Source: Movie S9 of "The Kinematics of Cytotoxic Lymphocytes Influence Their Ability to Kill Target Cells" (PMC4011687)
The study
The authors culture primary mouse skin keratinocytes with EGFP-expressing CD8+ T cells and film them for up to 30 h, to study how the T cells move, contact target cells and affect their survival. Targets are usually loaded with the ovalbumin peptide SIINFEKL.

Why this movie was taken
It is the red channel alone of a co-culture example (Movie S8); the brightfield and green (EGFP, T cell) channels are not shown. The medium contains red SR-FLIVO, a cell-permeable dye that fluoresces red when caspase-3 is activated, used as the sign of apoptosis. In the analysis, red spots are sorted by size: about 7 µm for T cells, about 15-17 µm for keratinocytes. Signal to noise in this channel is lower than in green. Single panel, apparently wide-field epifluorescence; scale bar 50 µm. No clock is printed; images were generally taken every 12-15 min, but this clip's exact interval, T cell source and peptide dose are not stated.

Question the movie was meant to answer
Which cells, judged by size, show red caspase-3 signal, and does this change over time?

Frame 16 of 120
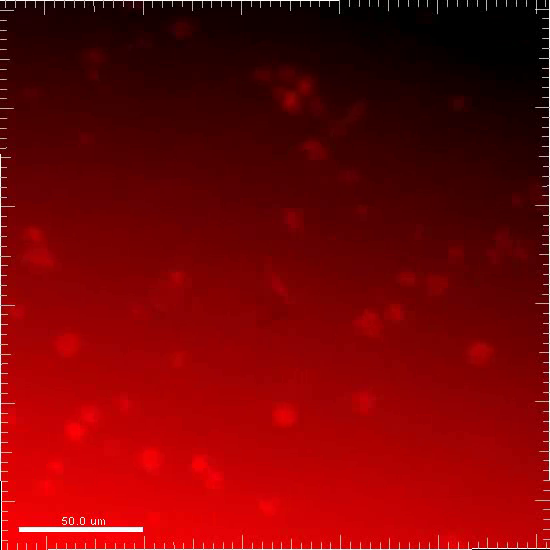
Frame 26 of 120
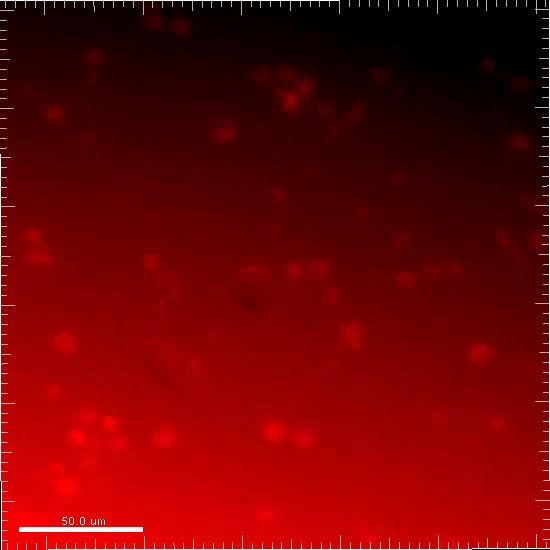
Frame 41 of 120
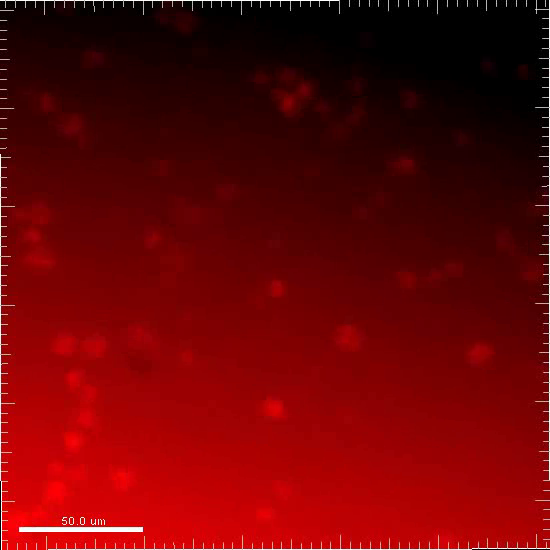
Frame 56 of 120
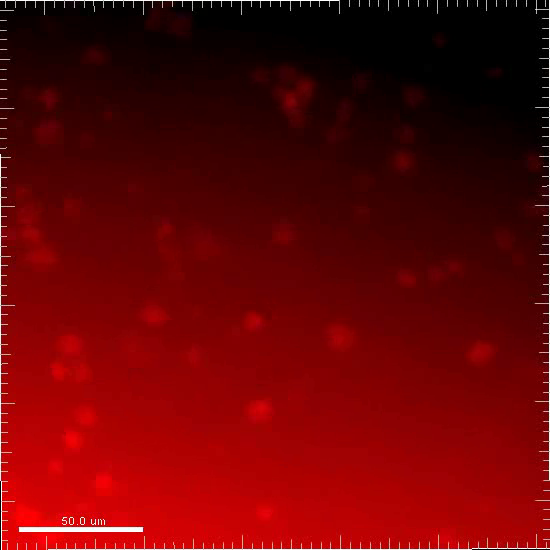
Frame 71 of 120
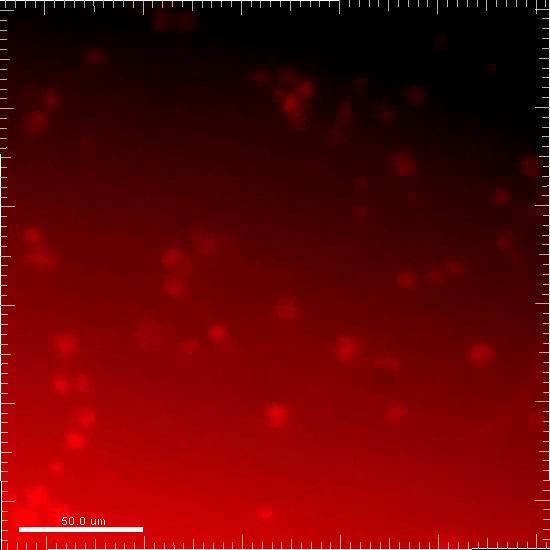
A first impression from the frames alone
T cells die in one frame step without a caspase flare. Four living T cells (EGFP+ in the three-channel movie) lose their part-dark form and EGFP within one step, at frames 12-13, 39-40, 53-54 and 109-110. None turns into a compact bright SR-FLIVO body. Classical apoptosis should give caspase signal before membrane failure. The pattern suggests lytic death, very brief caspase activity, or labelled cytosol leaking out with EGFP. If so, the red channel undercounts T-cell death and the bright 7-10 µm bodies come from another route or an earlier time. The abrupt losses are seen; the mechanism is inferred.

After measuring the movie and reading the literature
Four killer T cells burst without bright red
In one filmed culture of killer T cells with skin cells, four T cells lost their green label and became flat, grainy remains between one frame and the next without turning bright red with the death dye, but in another film from the paper the dye brightened only once the green was gone, so its absence does not reveal how the cells died.

How these cells died was not tested: the files hold no membrane dye, fast imaging or per-cell inhibitor data. What they do show is a sudden loss.

Four of four named T cells in this field change from EGFP-positive and refractile to flat, granular remains in one step, at frames 12-13, 39-40, 53-54 and 109-110. Green falls from 42, 56, 98 and 21 to 1, 7, 4 and 4. The remains stay in place, and one was followed for 25 frames, so the cells neither crawled away nor left focus. Another green cell stays bright at frame 40. The fourth event is weaker, as its green had already halved.

None of the four was seen to become a bright compact red body, though follow-up was only 11 frames for three. Red is not wholly absent: the third remnant rises from 5 to 15, half a bright body's level, and the first two show small gains. A collapsing large cell in the clip goes from 0 to 31 in six frames, but it is thicker.

The step from 'no flare' to 'not ordinary caspase death' is weak. In confocal Movie S1 one T cell shows no visible red to its last green frame, 10% red pixels at the loss, and about half three to four frames later. The measure subtracts green, so faint earlier red could be hidden. In Movie S7 one cell loses green in one step without later red. So 5 of the 6 events that I scored stayed without bright red and 1 did not; these were selected, not a survey, and Movie S5 was not scored. Fig. 3D shows a caspase-3 inhibitor raising T-cell survival from about 62% to 83%, a population result that leaves some death unexplained.

I infer membrane rupture, probably downstream of caspases, sampled at about 15 min with a late, weak reporter. Caspase-independent lysis and phototoxicity, which the Methods discuss, remain possible. The undercount claim is not shown: Movie S10 puts red spots on or beside two of the remains, and Fig. 6E, by its legend, counts survival by GFP alone.

The paper treats EGFP loss as a sign of T-cell death and says effectors die with targets; the passages I read do not describe loss without red. Figs 2, 3 and 8 were opened; the others were read as legends. Rupture after apoptosis, and its dependence on the dye, are known (PMC8289853). What is left is a caution, from a handful of cells, about scoring T-cell death by red alone.

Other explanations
1. Caspase-independent lysis (necroptosis, perforin/granzyme damage). For: no bright red in 4 of 4, or in S7; flat ghosts. Against: S1 cell; Fig. 3D; slow red gain of ghost E3. About 20%, untested.
2. Phototoxic lysis. For: Methods describe membrane damage and swelling with frequent exposure. Against: described for keratinocytes, and none detected at 12-15 min; losses spread over f13-f110. About 10%, untested.
3. Leaving focus or crawling away. Against: ghosts in place, other cells in focus. Under 3%.
4. Compression or display fault. For: f13 and f109 look coarsely blocked in the red clip. Against: losses are also in S8 as a change of form. Under 3%.
5. Dye insensitivity (red medium background, low signal to noise, thin remains): compatible with every mechanism, probably contributes.
6. Not T cells: they look about 15 µm, larger than the 7 µm setting. EGFP came only from the T-cell donors, so activated blasts are likely (inference).

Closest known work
Nearest opened besides the source: PMC8289853 (passages). Same: un-cleared apoptotic cells release their content (secondary necrosis), and apparent timing depends on the dye. Different: L929 cells, flow cytometry and DNA dyes; no T cell/keratinocyte culture, no FLIVO. 
PMC4011687 (source, opened): same cells; EGFP loss plus red defines T-cell death, and an inhibitor reduces it. Left as new: only that 4 T cells in one field and one in another lost EGFP without becoming bright red.
Not opened, search openings only: PMC7595122 (caspase-3/gasdermin E switch); PMC12770974 (caspase-8 in T cells); PMC3399409 (FLICA binds active caspases).

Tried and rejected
Withdrawn: in S7 the living cell's red value of -13 to -17 is not evidence of dye exclusion, because that measure subtracts green. S7 red after loss (about 0) was measured at a fixed place, backed by the images. 
The part-dark form as a T-cell feature: rejected; a rounding large cell shows it too (f82-85). 
Focus loss, crawling and flicker: rejected as above. 
Automated EGFP counts in S5 and S7: too noisy, not used. S1 f84-91: EGFP flickers with focus, not used. S7 f23-24: the cell may have left, not used. 
Not scored in S8: other EGFP objects that disappear, a dim one near the centre by f10, and ones near the top and left edges.

